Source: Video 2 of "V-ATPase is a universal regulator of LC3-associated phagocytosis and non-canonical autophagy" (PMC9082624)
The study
The authors study non-canonical autophagy, in which ATG8 proteins such as LC3 are conjugated to single-membrane endolysosomal compartments, including phagosomes. They use live imaging, inhibitors and mutants to ask how it is controlled and whether the proton pump V-ATPase has a part in it.

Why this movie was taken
It is part of the basic description of phagosome markers over time. RAW264.7 mouse macrophage-like cells, pre-treated overnight with interferon gamma, are given zymosan particles (yeast-derived) opsonised with human serum. No inhibitor is mentioned. The particles are not described as labelled. Left panel: LAMP1-RFP (red), a lysosome marker. Middle: GFP-LC3A (green), human LC3A. Right: merge, where overlap looks yellow. Spinning-disk confocal, 60x objective, image stacks every 30 s; printed clock in min:s, 00:00 to 06:00. The first and last frames show no scale bar.

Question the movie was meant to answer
How does the distribution of each marker change during phagocytosis, and how do the two compare in place and timing?

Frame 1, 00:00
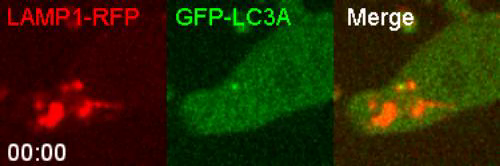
This macrophage is equipped to engulf yeast particles and digest them by fusing the new phagosome with lysosomes, and here it appears not yet to have begun. LAMP1-RFP marks late endosomal and lysosomal membrane, so its arrival on a phagosome would report maturation. GFP-LC3A is soluble until its C-terminal glycine is conjugated to a lipid. Other work shows that in LC3-associated phagocytosis, NADPH oxidase activity raises phagosomal pH, which promotes V-ATPase assembly and its recruitment of ATG16L1, and so conjugation onto the single phagosomal membrane [PMC9604538, PMC11361636]. Interferon gamma and serum opsonins probably favour the response by boosting oxidase and receptor-driven uptake. The movie asks whether LC3A and LAMP1 reach the same membrane, and in what order.

At present LC3A is spread through the cytoplasm, as expected for a mostly unconjugated pool. Its one distinct punctum, near the cell margin, lies beside or partly over a small LAMP1 pair and could be an autophagosome, an LC3-positive endolysosome or an aggregate. The lysosomes cluster in the blunt end of the cell, and one extends a thin tubule toward the cell body, a form common in activated macrophages. Neither marker outlines a ring, and no round zymosan-sized gap interrupts the cytosolic LC3A, so this plane gives no evidence of an internalised particle. A small round body just outside the upper margin, weak in both channels, could be an autofluorescent particle not yet taken up, or part of a neighbouring cell.

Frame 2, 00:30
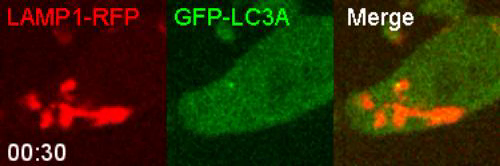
The macrophage is rearranging its lysosomes while LC3A stays largely cytosolic. In 30 s the thin tubule has given way to a thick LAMP1 bridge along the cell margin, ending in a bulky compartment nearer the cell body, while the large cluster in the blunt end has broken up into smaller pieces. That speed suits motor-driven transport along microtubules, probably with tethering or fusion between lysosomes. New LAMP1 synthesis would be too slow, though movement of lysosomes into the imaged plane could account for some of the gain.

The LC3A punctum persists against the small LAMP1 structure, now more compact, which strengthens the case that they are associated without showing that they share a membrane. LC3A is slightly dimmer in a soft-edged patch of the cell body, possibly the nucleus or a particle out of focus. Neither marker outlines a phagosome, so this lysosome movement cannot yet be tied to uptake.

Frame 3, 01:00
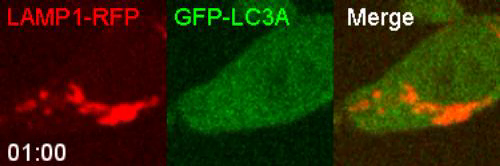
The macrophage keeps moving its lysosomal membrane out of the blunt end and along the margin toward the cell body, still without a visible phagosome. The bulky LAMP1 compartment now lies further in and sends a tapered extension ahead of it, while only small, scattered lysosomes remain behind. Such directional movement and stretching probably reflects motors pulling on membrane along microtubules, although lysosomes shifting between focal planes could contribute. The small LAMP1 structure near the upper margin has moved inward and become a hook, almost touching the bridge; contact at this resolution does not prove fusion, and the open curve is not a phagosome rim.

The LC3A punctum is no longer visible, so it has dispersed, degraded or left the plane, and its association with LAMP1 cannot be followed further. LC3A remains diffuse even over the large lysosomal mass, showing no detectable recruitment there. The dim patch in the cell body persists, which fits a nuclear feature but does not exclude an out-of-focus particle.

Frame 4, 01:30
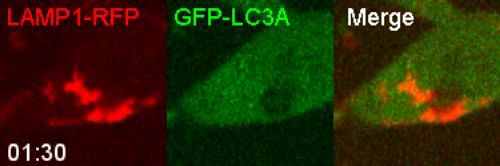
The macrophage now appears to have a zymosan particle inside its outline. A round gap has opened in the cytosolic LC3A beside the lower margin, as expected where an unlabelled solid particle excludes cytoplasm. Its sudden appearance could mean engulfment over these 30 s or an already enclosed particle moving into the plane, and one plane cannot show whether the cup has sealed. The gap is sharper and closer to the margin than the earlier dim patch, so that patch is probably a separate feature, perhaps the nucleus.

The gap's rim shows no LC3A enrichment, so lipid conjugation there is not yet detectable. Lysosomes crowd it: the bulky compartment has flattened and curved beneath it, while the former hook has thickened on its blunt-end side and sent out a fine spike. This partial cradle suggests lysosomes docking or being displaced by the particle; without a continuous LAMP1 ring, it does not establish fusion. The earlier lysosome movement toward this site may therefore have been related to uptake.

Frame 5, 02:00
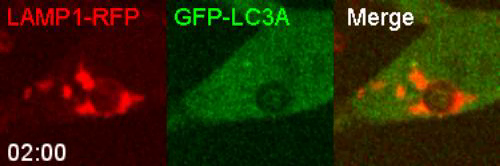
The phagosome is probably starting to mature by fusing with lysosomes. A faint, thin LAMP1 rim now follows most of the gap, joining bright lysosomes pressed against its sides, while the bulky compartment beneath has separated into two masses linked by a thin line. Fusion at those contacts would let LAMP1 spread through the phagosomal membrane, giving a weak rim with bright docking sites. Lysosomal tubules wrapped closely around the particle could look similar. The near-complete rim favours an enclosed phagosome, although one plane still cannot prove sealing.

LC3A has not followed: the gap is rounder and sharper, but its edge shows no enrichment, so LAMP1 is the first of the two markers detected here. Weak signal inside the gap probably comes from particle autofluorescence or out-of-focus light, since conjugated LC3A should mark the membrane. A small LC3A punctum has appeared near the spike of the upper lysosome; its identity is unclear.

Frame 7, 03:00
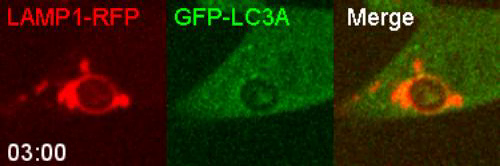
The phagosome has now gained LAMP1 around its whole visible edge, which strengthens the case that lysosomes are fusing with it. The weak rim became a continuous ring within 30 s and has persisted, as expected if LAMP1 delivered at a few contacts diffuses through one shared membrane. Tubules wrapped around the particle would less readily give such an even ring, though this resolution cannot rule them out.

The upper lysosome has shrunk to a slim stalk on the ring, possibly after giving membrane to it, while the lysosomes on the blunt-end side have gathered into a thick crescent. The opposite mass has rounded into a knob, so much lysosomal membrane remains docked or only partly merged. The phagosome has shifted about a third of its diameter toward the blunt end, probably pulled by motors.

LC3A forms no clear ring, but its recruitment may just be starting: the edge averages about 10% above the cytosol, unevenly and most strongly beside the lysosomal crescent, and an LC3A speck has sat on the upper edge since 02:30. The rise is small enough that part of it could be leakage from the bright LAMP1 signal. LAMP1 delivery still clearly precedes strong LC3A recruitment here.

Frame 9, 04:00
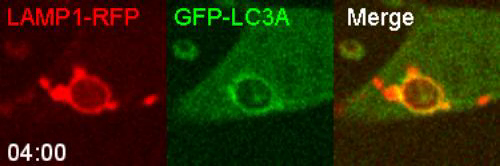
The macrophage is now recruiting LC3A to the phagosome, probably by conjugating it directly to the phagosomal membrane. A faint rim at 03:30, about 30% above the cytosol and clearest beside the docked lysosomes, has become a distinct ring by 04:00, about 40% above it. The continuous LAMP1 ring was in place by about 02:30, so a recognisable LC3A rim lags it by roughly 1 to 1.5 min, or less if the slight rise at 03:00 was its start. LC3A is therefore building up gradually, not arriving in one step. Enrichment spreading along the rim favours conjugation from the cytosolic pool, but the one or two specks at the edge at 02:30 and 03:00 leave room for a contribution from small LC3A-bearing vesicles. V-ATPase delivered by lysosomes could help trigger it, but these markers cannot show that.

LC3A also reaches the shrinking knob near the margin, yet the bright free lysosome has no matching enrichment, so the response is local and not LAMP1 bleed-through. The LAMP1 ring has strengthened while the knob and upper stalk have shrunk, consistent with further fusion. The small ring outside this cell, faint in both channels, may be an autofluorescent particle or part of another cell.

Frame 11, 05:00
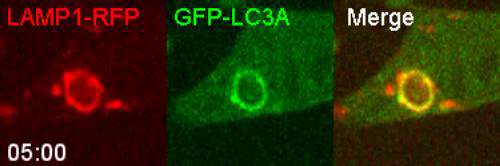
The macrophage is consolidating the phagosome as an LC3A-positive, LAMP1-rich compartment. LC3A strengthened into a bright, nearly complete ring by 04:30, about 1.8 times the cytosol, and stays sharp at 05:00, closely overlapping LAMP1. This probably reflects continued conjugation to the phagosomal membrane. Abundant LC3A remains in the cytosol at an unchanged level, so this one phagosome has not visibly exhausted the pool.

LAMP1 has thickened around the rim while the upper stalk and marginal knob disappeared and the blunt-end mass shrank to a small separate lysosome. Some of that membrane probably fused, flattening into the ring, but some detached: small lysosomes trailed off toward the blunt end at 04:30. The free lysosome near the lower margin, LC3A-negative at 04:00, moved toward the phagosome and had LC3A beside or partly over it at 04:30, fainter at 05:00. The LC3A may sit on that lysosome, since the two markers seem to be imaged a few seconds apart and moving structures look offset; or it may be membrane shed from the knob.

The phagosome outline has narrowed since 04:00, its LAMP1 ring by about a tenth; shrinkage, rotation of the particle or a different optical section could explain that.

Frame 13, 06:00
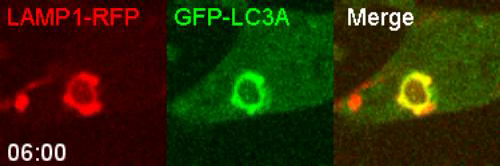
The phagosome keeps building up LC3A and is still taking on lysosomal membrane. Its LC3A ring has grown thicker and brighter since 05:00, and the rim now bulges where LAMP1 bulges, first on the cell-body and blunt-end sides. These shared bulges are probably excess membrane from fused lysosomes, or tubules starting to form, that has been conjugated along with the rest of the phagosome. The LAMP1 ring has meanwhile narrowed by a further seventh, so the membrane may be tightening around the particle, although a change of optical section could look the same.

The free marginal lysosome moved closer at 05:30 and by 06:00 appears to have joined the rim. Its outer part is LAMP1-rich but LC3A-poor, as expected for a newly docked or only partly merged lysosome. At the blunt end, a lysosome has sent out a long tubule with no matching LC3A. Conjugation thus stays concentrated on the phagosome, though a lone LC3A spot lay near the blunt-end lysosomes at 05:30.

Within this cell, LAMP1 arrives first, a recognisable LC3A rim follows about 1 to 1.5 min later and then strengthens for at least 2 min, and both persist to the end. That order fits lysosome fusion helping to trigger conjugation but does not prove it.

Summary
A macrophage digests an engulfed yeast particle by fusing its phagosome with lysosomes, and it can also attach LC3 to the phagosome's single membrane. From 00:00 to 01:00 LC3A was mostly cytosolic, with one brief punctum, while LAMP1-positive lysosomes moved along the cell margin toward the cell body. By 01:30 a round gap in cytosolic LC3A revealed a probable internalised zymosan particle, with lysosomes crowded against it. A faint LAMP1 rim formed by 02:00 and was continuous by about 02:30, while docked lysosomes later shrank, probably through fusion and partly through detachment. LC3A rose gradually: barely above the cytosol at 03:00, a faint rim at 03:30, a distinct ring at 04:00 and a strong one by 04:30, still intensifying at 06:00. Enrichment spreading along the rim favours direct conjugation from the cytosolic pool, though one or two LC3A specks on the edge at 02:30 and 03:00 leave room for some vesicle delivery. Known work shows that V-ATPase recruits ATG16L1 for this step [PMC9604538, PMC11361636], but neither protein was visible here.

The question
The movie answers clearly for this one phagosome. LAMP1 goes from scattered lysosomes to masses docked on the phagosome, then to a ring (02:00 onward). LC3A goes from diffuse cytosol to a ring on the same phagosome (03:30 onward, with a possible start at 03:00). At 02:00 LAMP1 partly outlines the particle while LC3A does not; at 04:00 both form rings, and at 06:00 they overlap closely except on an LC3A-poor LAMP1 bulge. A recognisable LC3A rim lags the continuous LAMP1 ring by about 1 to 1.5 min, sampled every 30 s, and its strength keeps growing for at least 2 min more. In the study's companion movie of another phagosome, LC3A also follows a late endosomal marker, Rab7, there by about 2.5 to 3 min, so the order recurs but the delay may vary. It answers only partly in general: sealing time is unseen, overlap is limited by resolution, and order does not prove that lysosome fusion causes LC3A recruitment.

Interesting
Lysosomes gathered near the future phagosome site before the particle was visible (00:30 to 01:30). Early receptor signalling could direct them there, or this could be coincidence; confidence is low. Labelled zymosan, a plasma-membrane marker and microtubule or dynein inhibition would test it.

LC3A was far stronger on the phagosome than on free lysosomes, including the tubule-bearing one at 06:00, which had none detectable. One free lysosome is a possible exception: it was LC3A-negative at 04:00, had LC3A beside or partly over it at 04:30 and 05:00, and then seemed to join the phagosome. A signal centred on the phagosome, such as local oxidase activity or a change in lumenal pH, could explain the selectivity, and exchange of membrane with the phagosome could explain the exception. The preference is fairly certain, its cause unknown. Imaging tagged ATG16L1 and V-ATPase subunits, with oxidase or V-ATPase inhibition and simultaneous two-colour capture, would help.

The LAMP1 ring narrowed by about a quarter between 04:00 and 06:00, as LC3A accumulated, and had bulges carrying both markers at 06:00. The phagosome in the companion movie also narrows after gaining LC3A. The membrane may be tightening on the particle and budding or forming tubules as lysosomal membrane is added; rotation or a different focal plane could mimic shrinkage, so confidence is low to moderate. Volume measurements from full stacks, a fluid-phase lumen dye and longer imaging, with and without ATG16L1, would test it.

